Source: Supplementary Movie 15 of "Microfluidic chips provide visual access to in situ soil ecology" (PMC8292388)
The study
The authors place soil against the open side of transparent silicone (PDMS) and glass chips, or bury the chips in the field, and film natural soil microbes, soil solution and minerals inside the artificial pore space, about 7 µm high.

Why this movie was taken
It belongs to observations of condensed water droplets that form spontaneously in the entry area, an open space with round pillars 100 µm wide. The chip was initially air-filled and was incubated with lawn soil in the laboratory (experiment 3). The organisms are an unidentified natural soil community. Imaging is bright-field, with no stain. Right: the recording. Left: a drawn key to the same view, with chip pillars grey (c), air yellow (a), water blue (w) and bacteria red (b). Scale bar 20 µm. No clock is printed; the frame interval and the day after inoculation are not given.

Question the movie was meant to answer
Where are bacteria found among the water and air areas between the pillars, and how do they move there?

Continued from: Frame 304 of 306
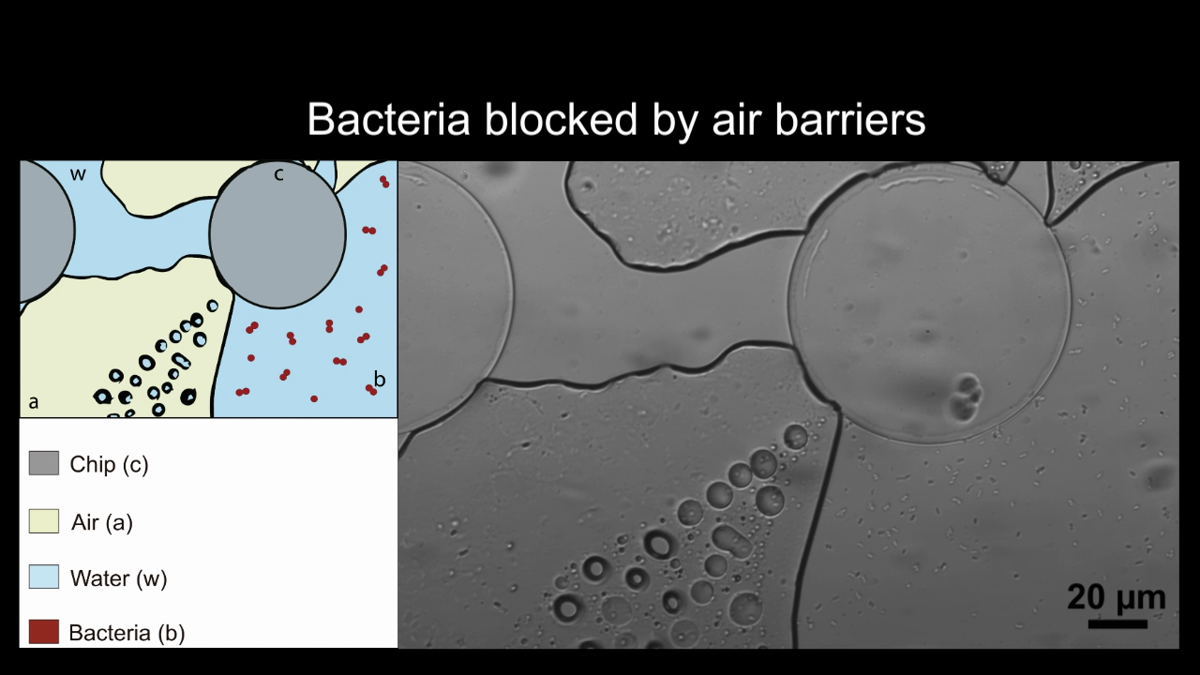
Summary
In this air-and-water pore space, bacteria occupy one water body and mostly sit still in it. Air and menisci separate that populated water, beside and below the right-hand pillar, from a water bridge between the pillars. The movie has no clock, so times are frame numbers.

At frame 1, about a hundred rods 2–3 µm long were scattered through the populated water, and none was recognisable in the bridge. About 96% still held the same place and angle at frames 301 and 304, so they are probably attached to, or resting on, glass or PDMS. A few others wandered or turned within a few micrometres: one below the pillar moved about 3 µm between frames 47 and 91, and one beside it nearly 2 µm between 91 and 130. Menisci stayed within 0.1 µm, and droplets kept their outlines.

Surface tension probably holds loose cells in, and pinned contact lines probably keep the water in place. The loose rods spread roughly as Brownian motion would. If so, the film probably spans only about ten seconds, too short to judge rare crossings or slow condensation; in another movie of this study, droplets enlarge over days.

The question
Location is answered: recognisable bacteria occupy only the populated water, and the bridge and air areas show none. One pale speck, smaller than the rods, wanders within about 3 µm in the bridge and cannot be identified. Specks in the air and dots in the droplets stay still and cannot be identified as cells.

Movement is partly answered: most rods do not move, a few jitter and turn, and no swimming run or flow is seen in any frame. Speeds in real units cannot be given. Blocking by air is a fitting inference, not a demonstrated cause. No rod was seen turned back, few were free to try, the bridge may never have been colonised, and its connections out of view are unknown. In another unsaturated device, Pseudomonas putida was likewise found only in liquid patches and was stopped by air gaps (PMC13637486).

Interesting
1. Nearly all rods are fixed while a few neighbours move freely. The cells could have attached, stopped moving in poor conditions, or died. The proportion is certain, its cause is not. Longer filming with a clock, viability staining and gentle flow to test detachment would separate these.

2. Rods form no crowd at the air interface and are, if anything, sparser within a few cell lengths of it. Crowding toward oxygen needs swimmers, so immobility alone could explain this, and oxygen supply need not. The lack of a crowd is certain, the explanation is not. Adding a motile, aerotactic strain and oxygen sensors would test it.

3. Condensate droplets lie in a slanting band rather than across the whole air pocket; one stays waisted, and the bridge's edge stays wavy. Residue from an earlier water edge or from microbes, such as extracellular polymers, could attract or pin water and so shape later habitats. On drying surfaces, pinning and salts do hold microdroplets around bacterial cells and even beads (PMC6824842). The pattern is clear, a microbial origin is a guess. Polymer staining, comparison with sterile chips and filmed drying and rewetting would test it; rewetting would also show whether bacteria enter the bridge once waters join.

